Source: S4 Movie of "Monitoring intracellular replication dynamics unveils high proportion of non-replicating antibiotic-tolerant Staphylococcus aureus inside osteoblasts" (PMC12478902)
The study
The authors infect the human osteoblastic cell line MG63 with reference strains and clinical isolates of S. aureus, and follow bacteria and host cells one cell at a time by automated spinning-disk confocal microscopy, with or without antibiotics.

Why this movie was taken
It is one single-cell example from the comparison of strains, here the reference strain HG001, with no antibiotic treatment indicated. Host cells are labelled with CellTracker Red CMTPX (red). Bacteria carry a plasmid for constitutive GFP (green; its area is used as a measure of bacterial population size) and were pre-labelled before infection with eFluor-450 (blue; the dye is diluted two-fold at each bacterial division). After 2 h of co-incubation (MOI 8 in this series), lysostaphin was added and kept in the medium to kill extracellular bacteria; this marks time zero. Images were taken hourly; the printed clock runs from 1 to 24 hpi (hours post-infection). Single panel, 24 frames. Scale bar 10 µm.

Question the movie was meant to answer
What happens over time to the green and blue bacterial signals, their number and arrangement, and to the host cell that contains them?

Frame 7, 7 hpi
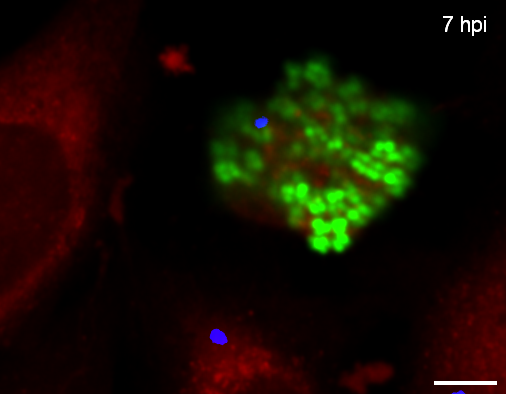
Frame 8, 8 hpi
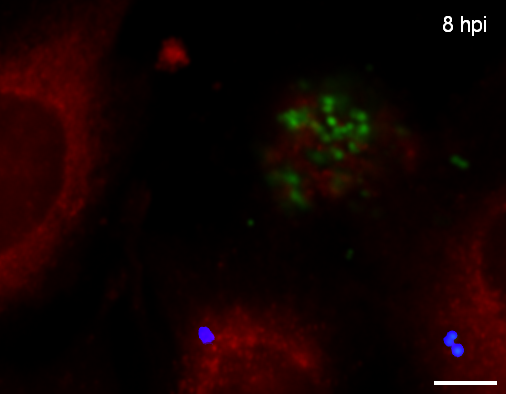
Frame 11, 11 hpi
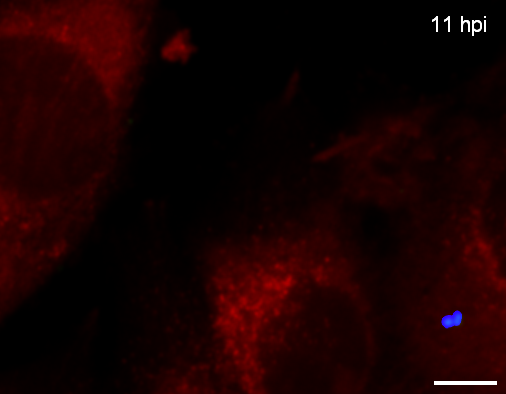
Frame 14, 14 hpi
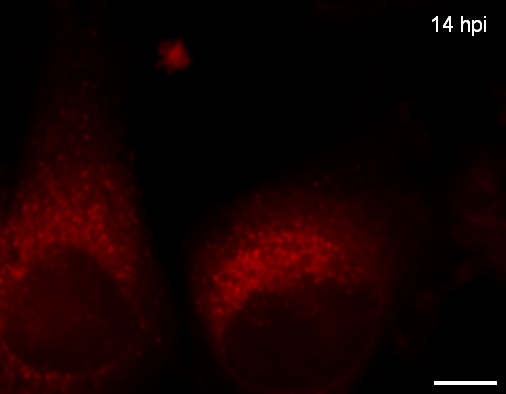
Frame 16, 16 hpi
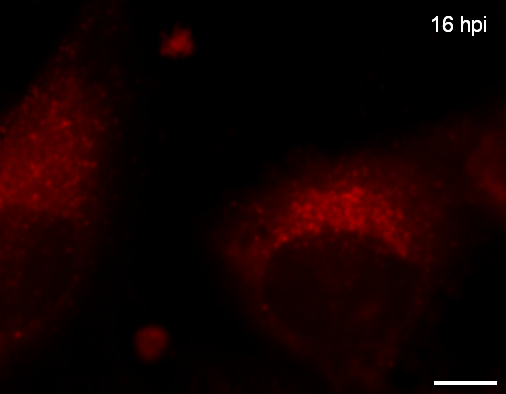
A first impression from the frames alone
Late, small GFP-bright group: delayed growth or capture of released progeny. Seen: at 12 hpi a cut-off group contains GFP-positive cocci with at least one dye-bright; at 13 hpi seven or eight GFP-bright cocci have no evident dye. The first host reached about a hundred by 5 hpi, so a population this small at 13 hpi either began growing late, grew slowly, or arrived late. Inference: two readings compete. A non-growing inoculum coccus may have resumed growth after hours, or a dye-poor coccus released at the 8 hpi lysis may have been engulfed, perhaps with debris, before lysostaphin reached it; three doublings in five hours would suffice. The dye-bright coccus at 12 hpi favours the first, but only if both frames show the same group.

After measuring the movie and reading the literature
Late bacterial cluster is probably ordinary delayed growth
One small green cluster of about seven bacteria, seen in two hourly frames in a neighbouring cell, looks like an original bacterium that began dividing hours late, as the paper already describes, but where it came from lies outside the picture and could not be tested.

The origin of this group could not be tested. It is one group in two frames; its host lies below the field before 12 hpi, and no second colour marks donor bacteria. What follows is the best-supported reading.

The observation is real. At 12 hpi a blurred green object with a saturated dye core touches the lower edge. At 13 hpi about seven sharp green cocci, with no displayed dye, sit in a round red-free hole. Their 516 GFP pixels are close to the 461 in the whole field at 1 hpi, so the population is small for its time. That it lies in a vacuole is inferred; no membrane is labelled.

Delayed growth of an inoculum bacterium is most likely, about 80%. In three of three late groups that I could follow from a dye-bright coccus (S5, S6, S7 upper-left), displayed dye vanished while GFP area rose. S5, the same strain, passes from a blue core in a green halo to all green in one hour, 363 to 750 pixels. S6 does so in a similar dark hole. S7 holds nearly constant until about 20 hpi, then doubles about hourly. At the S5 rate, this group would have begun near 10-11 hpi.

Several measurements weaken this. The blue display is almost binary, so dye loss looks sharper than it is. In the first host, a dye-bright passenger overlaps dye-free progeny at 3 hpi, so a dye core in green need not be the dividing coccus. S3 grows from a coccus with no displayed dye. The group moves about 12.5 µm between frames, though tracked links in S5 and S7 are as large. Four further late groups, of seven noted, do not show the full dye-bright start.

Capture of released bacteria gets about 5% in total. Field GFP falls from 205,956 to 8,944 within an hour of lysis, nearly all of the rest being the dye-bright trio. S7 shows debris cocci can stay fluorescent for hours, but visible uptake followed by growth was seen in none of seven late groups, and I have no positive case proving I would recognise it. Fate at 14 hpi is open: aborted growth, exit, or focus.

The source paper reports replication after variable delays and plots 65 HG001 onsets, up to about 17 h; Fig 2E-F shows a delayed HG001 case. PMC5515828 describes related mixed fates in endothelial cells. Nothing new remains beyond one unreported edge example, so I score it low.

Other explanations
(1) Slow growth since time zero, or an older group partly out of focus: about 8%. Two frames cannot measure a rate; sharp resolved cocci in one hole at 13 hpi make a much larger hidden group less likely. (2) Capture of dye-poor progeny released at 8 hpi: about 3%. For: timing, a few green dots outside the host at 8 hpi and faint ones at 9. Against: dye core at 12 hpi; field GFP falls from 205,956 at 8 hpi to 8,944 at 9 hpi, almost all of that in the dye-bright trio. (3) Re-uptake of the first host's dye-bright passenger, no longer seen there at 8 hpi: about 2%. Dye would fit; no movement is seen. S7 shows debris cocci staying fluorescent for hours after lysis, so survival of signal is possible; the coccus that then grew beside it first appears near the field edge, apart from the debris, and its own origin is unseen. (4) Other or undecidable, including different groups at 12 and 13 hpi with unknown origins: about 7%. If the frames show different groups, the dye argument falls. Fate: no green at 14 hpi in the apparent, intact host. An aborted phase as in S6, exit at the left edge, or loss of focus cannot be told apart.

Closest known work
Nearest: PMC12478902 (source, opened): same strain, assay and delayed onset, with 65 HG001 fast phases in S7 Fig. Left as new: nothing beyond one unreported edge example. PMC5515828 (opened at passages): USA300 in endothelial cells by time-lapse; proliferation with lysis, non-replicating persistence, or transient multiplication later controlled; gentamicin kept in to prevent new infection. Same heterogeneity of fate; different host, strain and drug, no dye dilution in the passages read. PMC8443034 and PMC8013776 (not opened; search abstracts only): cytosolic replication after escape, and replication in phagosomes. Released S. aureus re-entering osteoblasts under lysostaphin: not found in the titles and openings returned by; a limited search.

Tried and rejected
Back-tracking before 12 hpi: impossible, region below the field. Matching a 14 hpi aftermath: bright red puncta and a small dark patch near (15,265) resemble S6, but the host moved far and another cell overlaps; no conclusion. Reading blue loss as many divisions: rejected, display nearly binary (12 levels here, 2 in S5 and S7). Seeking capture in S7 as a positive control: none shown, so the absence of visible capture elsewhere is not backed by a positive case. First automated tracks failed or lost the object in S3, S5, S6 and partly S7; S3, S5 and S6 were replaced by region measurements.

